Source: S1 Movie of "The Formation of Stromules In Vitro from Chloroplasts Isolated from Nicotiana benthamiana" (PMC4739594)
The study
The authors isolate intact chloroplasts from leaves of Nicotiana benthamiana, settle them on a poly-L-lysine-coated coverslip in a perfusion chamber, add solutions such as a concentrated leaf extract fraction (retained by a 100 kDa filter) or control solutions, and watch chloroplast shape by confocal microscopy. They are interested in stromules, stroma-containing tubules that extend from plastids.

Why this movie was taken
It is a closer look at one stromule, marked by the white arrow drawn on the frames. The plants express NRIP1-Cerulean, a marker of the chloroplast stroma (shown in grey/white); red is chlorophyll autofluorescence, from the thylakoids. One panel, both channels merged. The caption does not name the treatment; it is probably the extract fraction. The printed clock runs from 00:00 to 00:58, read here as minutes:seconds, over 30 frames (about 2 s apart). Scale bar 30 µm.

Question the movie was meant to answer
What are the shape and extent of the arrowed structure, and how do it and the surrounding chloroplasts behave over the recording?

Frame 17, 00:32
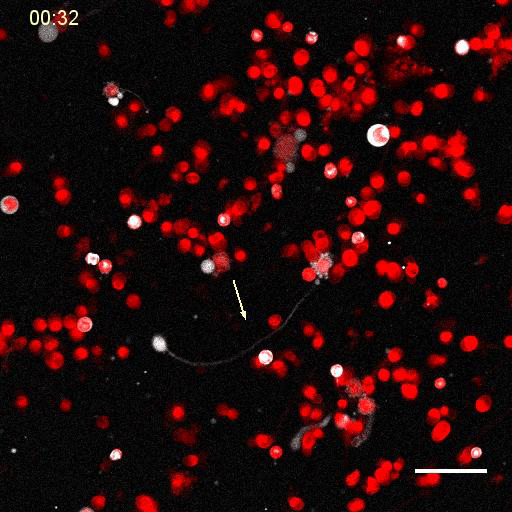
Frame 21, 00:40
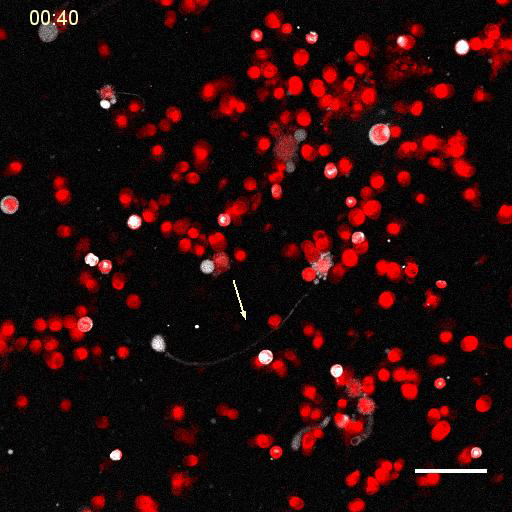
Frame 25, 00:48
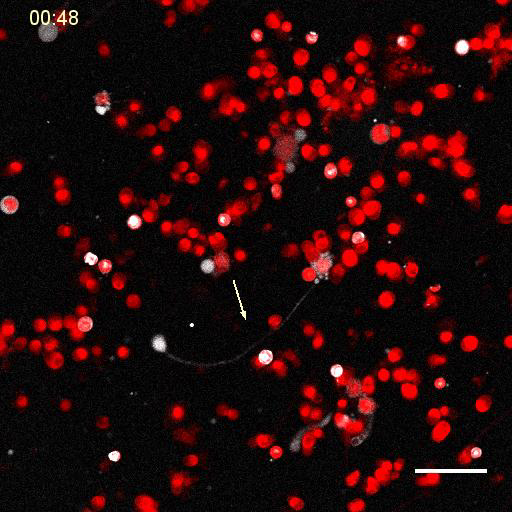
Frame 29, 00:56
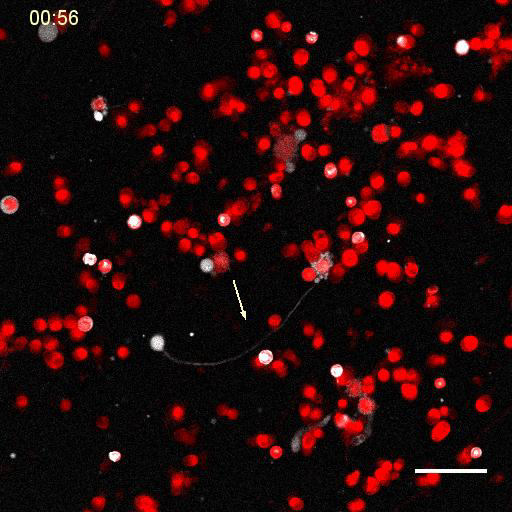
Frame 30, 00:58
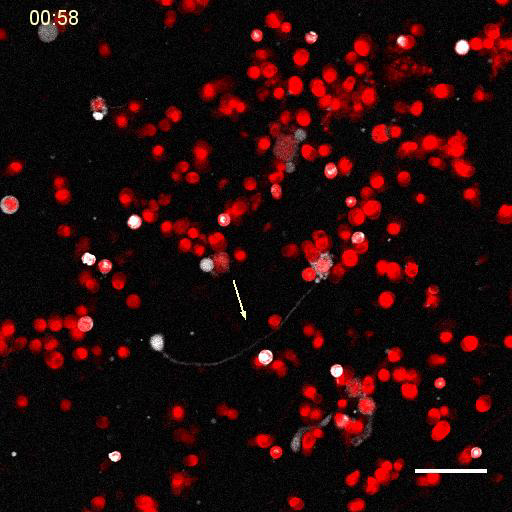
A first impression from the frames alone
One swollen chloroplast loses its stroma over about 20 s without collapsing. The frames show NRIP1-Cerulean steady until 00:36, falling from 00:38 with a lopsided haze outside, reduced to a faint rim by 00:48 and gone by about 00:56. The rounded outline survives the first seconds of loss and the plastid stays in place. Free diffusion from a wide-open body this small should be much faster. Inference: marker leaks through one small or partly resealing breach, or is released slowly from a crowded stroma or from large complexes. Persistence of the outline favours diffusive exchange over a pressure-driven burst. The event may show directly how the many marker-poor plastids in the field arose.

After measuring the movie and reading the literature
A chloroplast suddenly springs a leak
In one field of isolated chloroplasts, 2 of about 36 bright spots followed abruptly lost their soluble fluorescent protein with time constants of 4-6 seconds while keeping their chlorophyll, and in 1 of the 2 the lost protein was seen as a cloud spreading mainly to one side.

The decisive tests of cause (dye entry, an envelope marker, a z-stack, changed osmolarity, a matched control) cannot be run on these movies. What follows separates what is seen from what is inferred.

Seen: a chloroplast isolated from its cell is useful only while its double envelope holds, and one large chloroplast in this field loses its soluble contents on camera. Its stromal marker is nearly steady until 00:36, then falls from the next frame along an exponential with a time constant near 6 s. Part of the signal was clipped, but the unclipped region breaks at the same frame. Its chlorophyll stays and other bright plastids keep their marker, so bleaching and defocus are very unlikely. A faint cloud, absent in frames 17-19, appears mainly above it in frame 20 and spreads. A small bleb emerges at the upper right and holds marker while the body empties.

It happens twice among about 36 bright spots followed. The second plastid, cut by the bottom edge, brightens and enlarges for one frame and then empties with a time constant near 4 s, keeping chlorophyll; no cloud could be measured there. So the one-sided cloud and the bleb are each one case. None of the four other movies that could be searched shows a comparable loss, but they differ in frame rate and field.

Inferred: the envelope fails locally and marker then diffuses out. A point-source model fits the cloud with a diffusion coefficient near 20 um2/s. Against it, the fitted amount is 2-4 times the clipped estimate of content, and the model is symmetric whereas the cloud is not. The plastid's rim fades about equally all round, so it does not show where the breach is. The first reader argued that slowness needs a small or resealing breach. It need not: one hole of 0.4-1.7 um radius would give this time constant by ordinary diffusion, though other geometries would also fit. The apparent outline shrinks about 1 px at onset and more later, so a brief pressure-driven spurt remains possible and 'without collapsing' is only partly shown. The chlorophyll crescent is mainly a display effect.

The paper's text as read and its five figures do not report the event. Broken chloroplasts without stroma are well known; the nearest opened paper shows marker release in stressed leaf tissue over tens of minutes. New is only the seconds-scale timing in two isolated chloroplasts and the cloud in one. That such events made the many marker-poor plastids is unproven; these also abound in the buffer control.

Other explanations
1. Leaves focus or rolls: against, chlorophyll and position kept and cloud outside; 0.02 for the target, 0.08 for the edge plastid, which is cut by the frame and has no cloud.
2. Bleaching, quenching or pH change of Cerulean: against, external cloud, steady neighbours, bright bleb; 0.02.
3. Small or resealing pore, or slow release from crowded stroma or large complexes (first reader): D about 20 um2/s is below dilute GFP (about 90, established knowledge), so a large complex or a viscous extract is possible; tau alone does not require it; 0.25.
4. Pressure-driven burst as the main route: the exponential tail argues against it, but a spurt within the first frame is allowed; 0.1.
5. Drifting bright particle as trigger: it is near the plastid around frame 20 but had wandered past since frame 1; coincidence likely; 0.05.
6. Light damage, extract or osmotic stress as the cause: not testable here.

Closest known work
Nearest opened: PMC3682959 (passages): GFP lost from chloroplasts in tobacco and lettuce tissue under Erwinia or paraquat with chlorophyll kept. Same end state; differs in being in cells, over tens of minutes to an hour, and described as gradual release from intact chloroplasts.
PMC8107281 (opened in passages): Percoll-isolated chloroplasts include broken ones with good shapes; static staining, no event.
PMC4739594 (source, opened): does not report the event.
PMC10156165 (abstract in a check only, not opened): photodamaged chloroplasts in autophagy.
Stripped chloroplasts without stroma are textbook knowledge (not retrieved). Left as new: only the seconds-scale timing of loss in 2 isolated chloroplasts and the one-sided cloud in 1. Ten searches of open titles and abstracts found no such recording; this is limited evidence.

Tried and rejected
Focus, drift and bleaching. Saturation as the source of the onset. Swelling of the target beforehand (measures disagree). Cloud at the edge plastid: looked for, not measurable (0-1 grey level). S5 upper-left bright plastid gone between 01:00 and 01:05: whole plastid including chlorophyll disappears as others shift, so moved away, not leaked. Other drops flagged in S3-S6 are judged from position and trace to be clock digits, drawn arrows, moving stromules or plastids leaving the field; only the S5 case was re-viewed. S6 unarrowed plastid: signal 154 to 108 over about 8 min, then level; slow, cause unknown, not counted.

